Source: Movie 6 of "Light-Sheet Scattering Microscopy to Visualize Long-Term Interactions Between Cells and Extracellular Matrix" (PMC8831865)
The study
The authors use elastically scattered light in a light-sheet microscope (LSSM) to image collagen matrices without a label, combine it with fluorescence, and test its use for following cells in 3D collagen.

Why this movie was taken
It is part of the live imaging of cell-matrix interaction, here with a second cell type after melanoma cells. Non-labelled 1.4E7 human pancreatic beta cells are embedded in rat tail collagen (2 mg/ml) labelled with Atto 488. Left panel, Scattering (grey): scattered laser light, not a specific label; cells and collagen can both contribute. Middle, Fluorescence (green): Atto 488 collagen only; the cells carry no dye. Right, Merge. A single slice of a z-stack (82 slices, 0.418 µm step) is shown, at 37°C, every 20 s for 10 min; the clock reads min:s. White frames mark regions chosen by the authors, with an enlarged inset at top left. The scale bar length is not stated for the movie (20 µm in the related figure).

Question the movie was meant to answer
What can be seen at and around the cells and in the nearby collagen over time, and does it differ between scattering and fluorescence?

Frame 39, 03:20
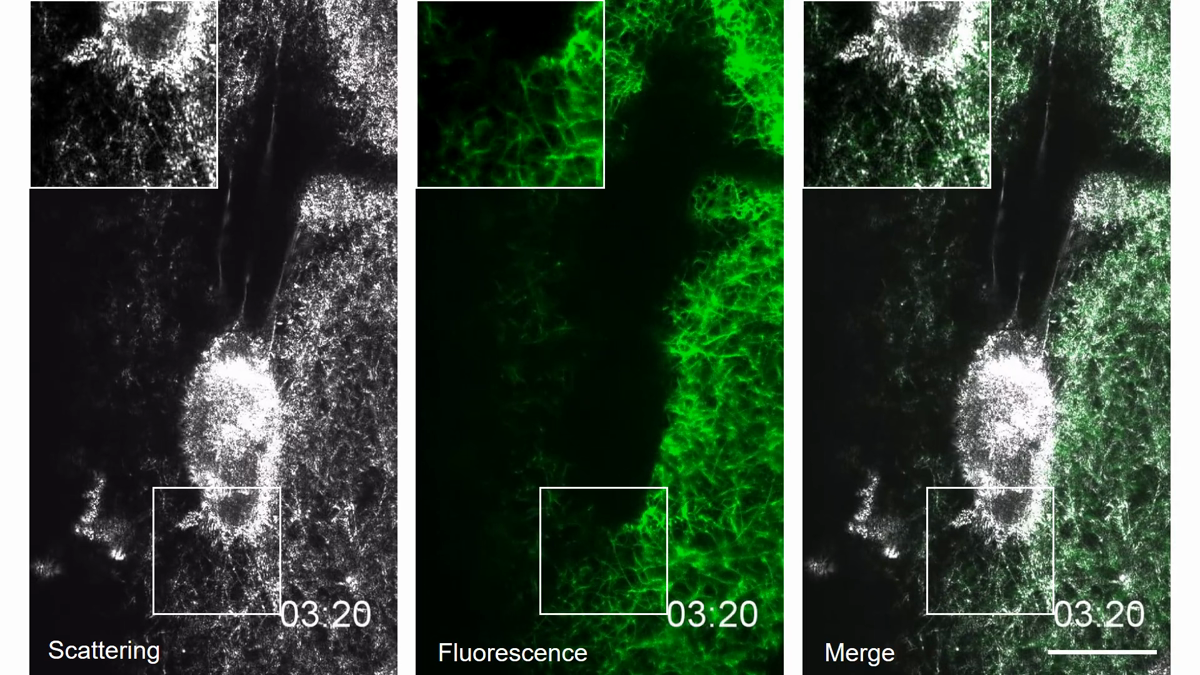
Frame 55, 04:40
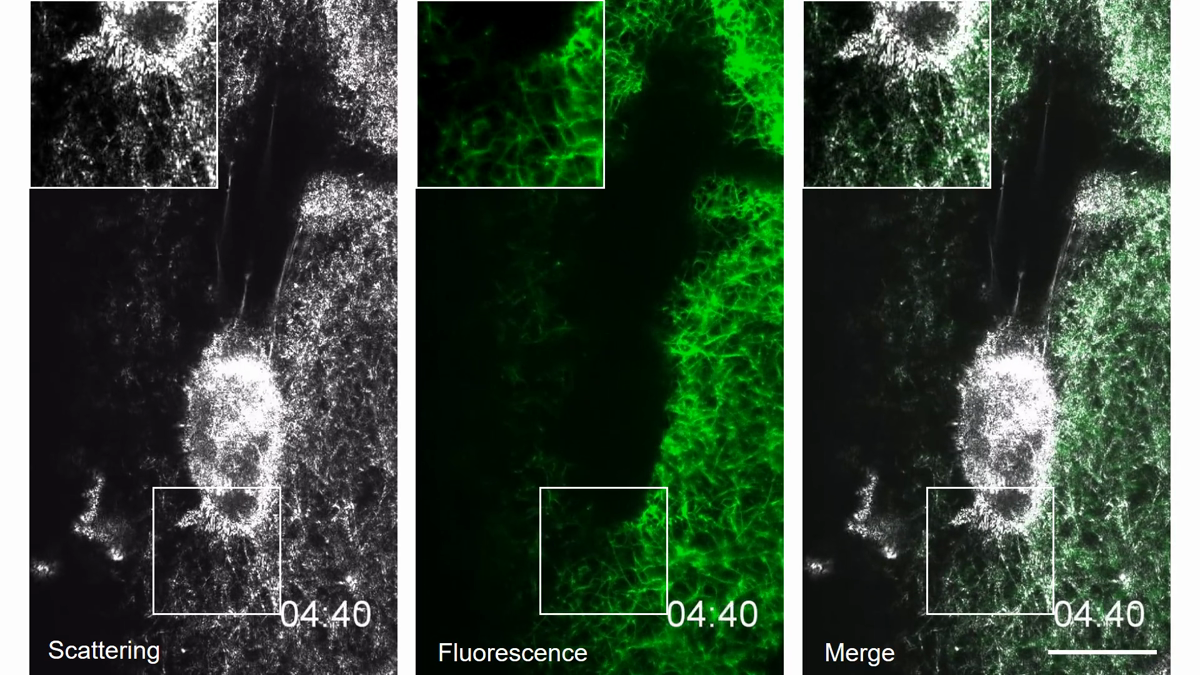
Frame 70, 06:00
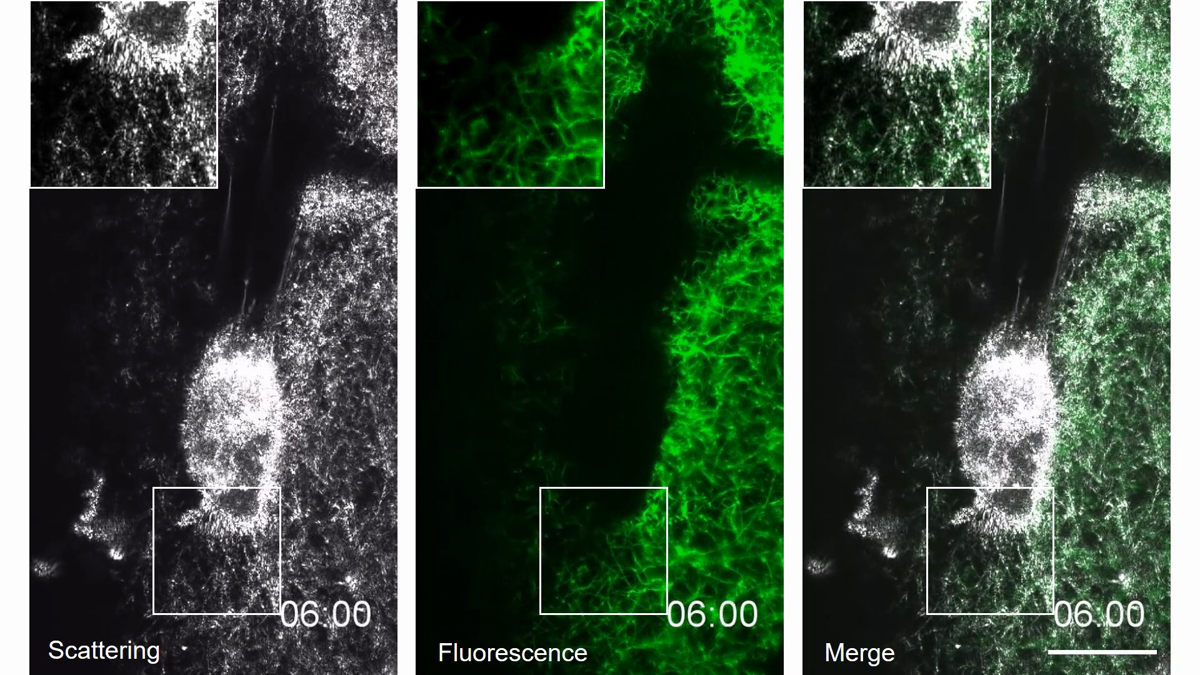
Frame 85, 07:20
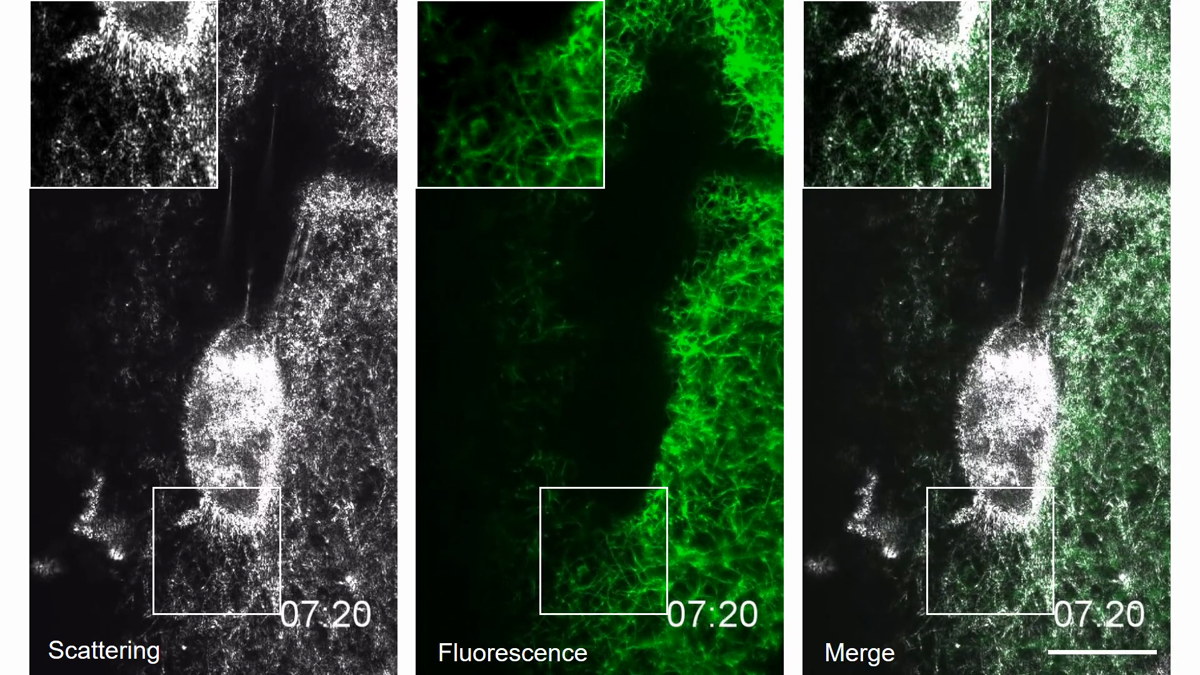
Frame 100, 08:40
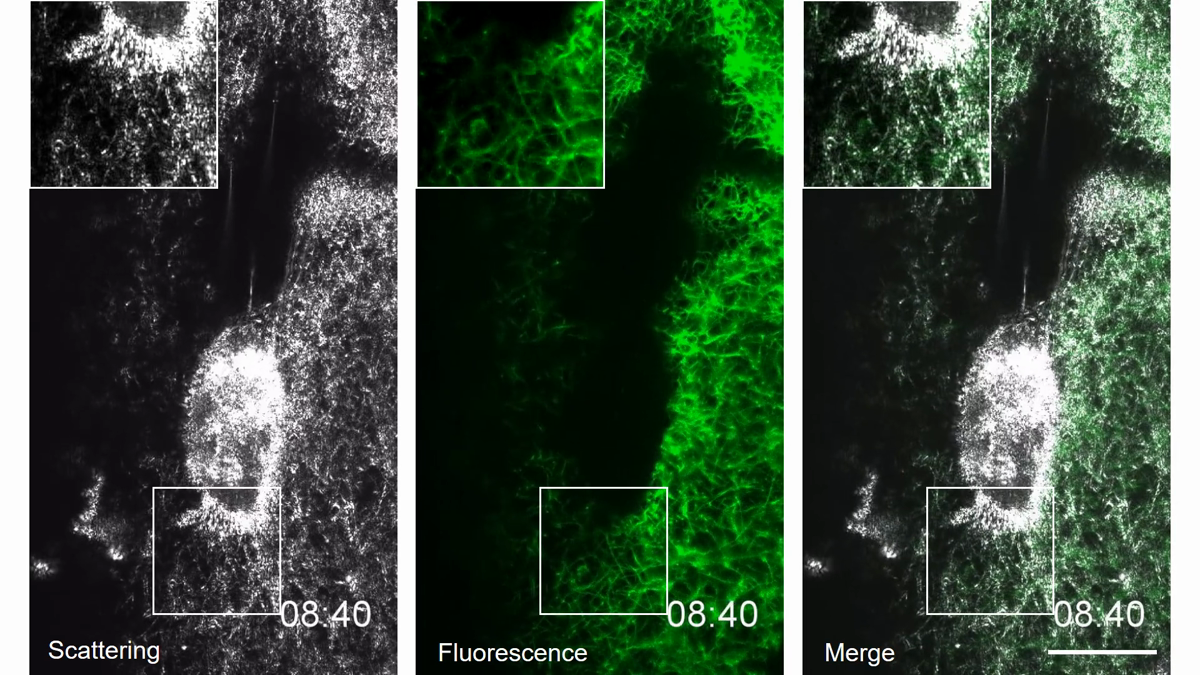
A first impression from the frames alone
Cell body and collagen mass converge along straight strands that carry no visible collagen label. Seen in the frames: the body creeps about 3 µm (if the bar is 20 µm) toward its strand-bearing pole and the collagen flank. The Atto 488 mass at the far end of the shoulder bundle moves roughly half a micrometre toward the cell, while distant collagen hardly moves. From about 03:40 the bundle resolves into several parallel lines, which show in scattering without clear Atto 488 signal. Inference: these are cell processes that bear load across a collagen-poor gap and reel the cell forward, rather than passive remnants. This would be unusual for an insulin-secreting line, and it can be seen only through label-free scattering.

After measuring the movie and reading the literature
Cell and nearby collagen converge beside unlabelled strands
In one filmed beta-line cell, the upper edge shifts 2-3 micrometres toward a clump of collagen while the clump moves about half a micrometre toward the cell beside a bundle of thin threads, but the two movements come at different times and nothing shows that the threads do the pulling.

What is missing comes first. This is one cell, one collagen mass and one slice. No strand was cut, no inhibitor used and no z-stack was available, so cause is untested. Two tests that could be run, timing and the other strands' anchors, went against the idea that strands reel the cell in.

The convergence itself is seen. Over 31 time points the labelled mass moves 2.7-3.4 px toward the cell relative to each of six reference patches, about 0.5-0.6 µm if the bar is 20 µm. Scattering at the mass is too poorly correlated to confirm it. The cell's upper edge rises 13-18 px, or 2.3-3.2 µm; the lower edge depends on threshold. Flank collagen moves the opposite way to the mass, and the flows meet near the upper pole, which drift cannot produce. Yet matrix on the left moves away from the cell, so this is not uniform contraction.

The first reader's story needs changing. The parallel lines are there from time zero, about three of them, and the bundle thins. The cell edge makes most of its advance by 05:20, while the mass does most of its moving after about 06:20. The collagen where the other long strands end does not approach the cell.

Three of three free strands lack a label peak, and the test detects dim collagen of similar scattering contrast. The shoulder bundle lies on a bright collagen edge, so its label status is open.

Could the bundle carry load? Collagen beside it moves 2.1-2.5 px toward the cell, against 0.5-0.7 px deeper in the same collagen and 0.6-1.1 px along the flank edge. That permits the idea, but collagen forms the same edge, and a free edge may simply be more compliant. Scattering below the mass also rises from 45 to 112, mostly late, so material entering the slice may add to the apparent motion.

The source paper already reports the strands, their lack of fluorescence, their parallel 3D course to the cell body, and matrix distortion by contraction in this movie. The nearest other paper opened, PMC10605924, shows carcinoma protrusions pulling collagen inward while cells move outward, with recoil on severing. What is left is a displacement map and its timing beside one bundle. Strands recur in two of three movies opened; convergence along them in none, and Movie 4 shows none when corrected. I judge traction by the cell 70% likely and load in the bundle about 25%. Severing the bundle in a full-stack recording would decide.

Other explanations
1) Out-of-plane motion or collagen entering the slice: 25% as main cause, likely contributory. For: scattering below the mass rises 45 to 112 and fluorescence 17 to 36, most of it late; mass correlation falls to 0.83. Against: opposed graded vectors in neighbouring matrix, correlation mostly 0.9 or more. Untested without the stack.
2) Whole-field drift: <5%. Against: opposite directions in one field and the same answer with six references.
3) Traction through the continuous collagen edge, strands passive: 45%. For: collagen borders the bundle and moves with it; the strand-less flank edge also moves toward the cell, 0.6-1.1 px; other strands' anchors do not approach. Against: bundle edge moves 2-3 times more than the flank edge at similar distance, although edges with and without strands are not otherwise matched.
4) Passive retraction fibres or tethers (40% as identity of the strands; compatible with 3). For: the authors saw strands form as melanoma cells moved away; the bundle predates the window and thins. Against: a taut tether can carry some force.
5) Thin or weakly labelled collagen: 15% free strands, 25% shoulder bundle. For: labelled collagen diluted 1:25-1:50 and the authors concede it. Against: label test on free strands.

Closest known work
NEAREST: PMC10605924 (opened, passages). Long slender protrusions pull collagen inward by myosin II while cells move outward; severing gives about 1 µm recoil. Differs: carcinoma spheroids, 2-4 µm wide protrusions, hours, perturbation tests; says these cells lack such protrusions when migrating singly.
PMC8831865 (source, opened): same cell, strands and general contraction statement.
PMC6414652 (opened, passages): cells recruit fibres, then translocate on adhesion failure; synthetic fibres.
PMC9098560 (opened, passages): pushing and pulling of collagen by single bladder cancer cells.
PMC4909212 (opened, passages): reflectance traction microscopy, pull and push at one cell.
Search abstracts only: PMC5818004 (fine protrusions of zebrafish islet cells); PMC7961802 (sister line 1.1E7 is a human islet/PANC-1 hybrid). That 1.4E7 is of the same hybrid family is established knowledge, not tested; it weakens "unusual for this line".
LEFT AS NEW: a displacement map and its timing beside one strand bundle, in one 1.4E7 cell.

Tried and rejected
Drift (six references). Late appearance of the bundle. Synchronous reeling (0.35, -0.33 and timing). Frame-to-frame cumulative tracking gave false shifts near panel edges and overlays, so direct matching to the first time point was used. Vectors of about 8-12 px at the gap edge and in the cell are mismatches and were discarded. Segmented cell area and centroid are confounded by brightness. Movie 4's first measure was a whole-field shift; corrected, it showed no convergence. A uniform contraction was rejected because left matrix moves away. Searches on beta-cell traction, protrusions, the line, retraction fibres and contractility found no matching case; only open literature was reachable.

